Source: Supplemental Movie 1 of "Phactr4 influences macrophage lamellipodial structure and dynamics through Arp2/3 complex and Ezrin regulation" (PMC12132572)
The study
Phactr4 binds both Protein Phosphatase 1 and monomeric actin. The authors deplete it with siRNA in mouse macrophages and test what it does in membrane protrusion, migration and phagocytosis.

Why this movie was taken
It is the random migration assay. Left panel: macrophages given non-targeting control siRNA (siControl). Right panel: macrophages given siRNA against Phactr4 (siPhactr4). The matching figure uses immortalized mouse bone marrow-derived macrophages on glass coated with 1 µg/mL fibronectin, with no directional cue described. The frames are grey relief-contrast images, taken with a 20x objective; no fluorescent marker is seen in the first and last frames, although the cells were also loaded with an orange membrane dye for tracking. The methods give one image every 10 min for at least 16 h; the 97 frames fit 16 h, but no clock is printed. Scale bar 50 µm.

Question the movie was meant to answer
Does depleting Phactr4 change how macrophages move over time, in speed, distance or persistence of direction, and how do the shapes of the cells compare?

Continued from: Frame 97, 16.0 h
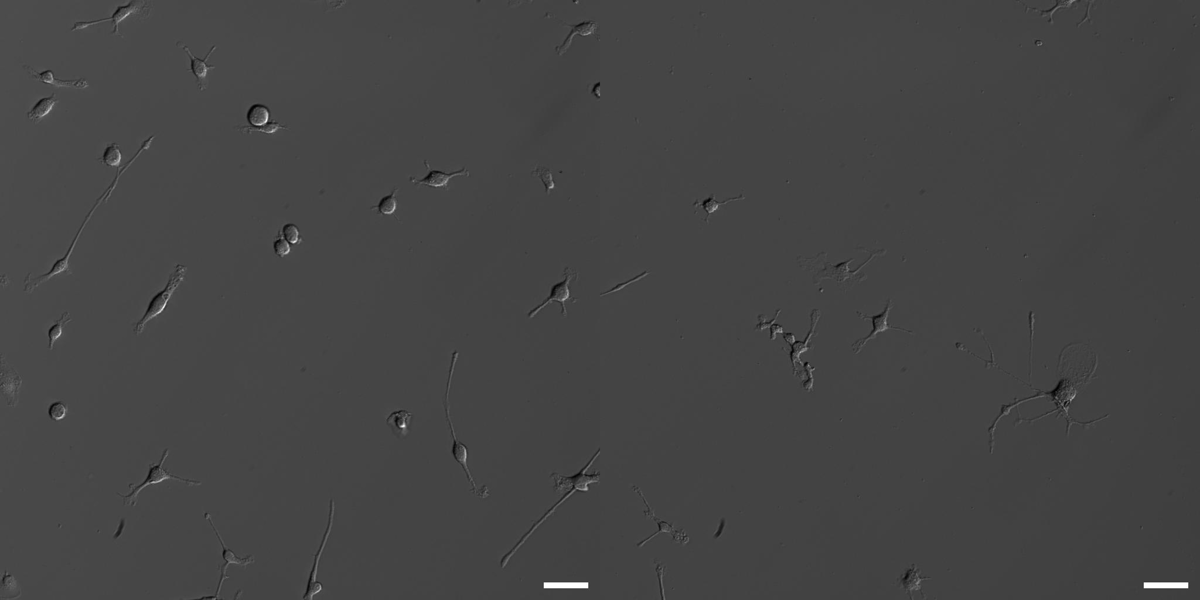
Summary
Macrophages move when one actin-driven front outlasts its rivals and the body and rear follow; opposed adhesions otherwise hold the body between arms. Control cells repeatedly broke this balance by losing an arm. One compact control released its tail, covered roughly 100 µm in 50 min (2.7–3.5 h) and, with pauses and reversals, ended about 475 µm from its start by 12.3 h; central spindle cells ran, stalled and reversed (6.8–9.3 h, 10.8–11.5 h). Several controls barely moved for 16 h, including the three-armed cell, whose tips took turns until it became a two-ended spindle late on. Phactr4-depleted cells adhered, protruded and spread. The large cell opened broad, thin sheets again and again from 1.7 h, but most moved off or decayed into stalks and forked arms (1.8–3.7 h, 9.3–11.5 h) while the body stayed; it moved when a sheet stayed beside it (7.8–8.3 h, after 14.0 h). Depletion did not abolish travel: the left cell followed its front about 60 µm out of the field (9.3–10.0 h), and a lower-left cell travelled, retracted its tail and reversed (0–2 h, 7.2–9.3 h). Myosin, adhesions and actin were not visible, so the mechanisms are inferred.

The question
Partly. Depleted cells are often more branched, with thin, crooked arms, whereas controls are mostly smooth spindles or three-armed; this is clearest at 0.0, 4.5, 12.3 and 16.0 h. The paper's close-up leading-edge movie shows a similar contrast, one broad lamella against beaded, forked arms. Travel also looks reduced: the cluster stays in place and the large cell ends less than 100 µm from its start, mostly through late, slow movement, while some controls cover nearly that in an hour. However, immobile controls and mobile depleted cells overlap. Persistence is unresolved because controls also reverse often, although the short life of the large cell's fronts suggests how it could fall. One sparse depleted field, with cells crossing its edges, cannot give population speeds; tracking many cells, knockdown checks and a rescue are needed.

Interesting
First, the three-armed control cell's tips fanned out and tapered in turn for about 14 h, its upper tip returning every one to three hours, suggesting competition for actin or membrane tension. I am fairly sure of the alternation, not its cause; tip kymographs, a Rac sensor and local laser cutting of one arm would test it.

Second, some depleted arm tips stayed where they were for most of the movie: the large cell's upper tip from about 3 h to the end, another of its tips from about 5 to 15 h, and one in the cluster until 13.8 h. As the large cell moved, these arms thinned to beaded strands still linked to it, perhaps retraction fibres. A stationary control also held one tip for about 8 h, so this is not unique. Integrin and paxillin imaging could test slow adhesion turnover.

Third, I saw about five probable or clear control divisions and, after depletion, two likely ones in the cluster at 14.3–14.5 h, which released its long-held arms as it rounded. One large control cell stayed mostly round and undivided from 12.0 h, apart from a loosening at 13.3–13.7 h; it could be arrested, polyploid or dying. DNA and cell-cycle reporters, with a viability dye, would settle both.

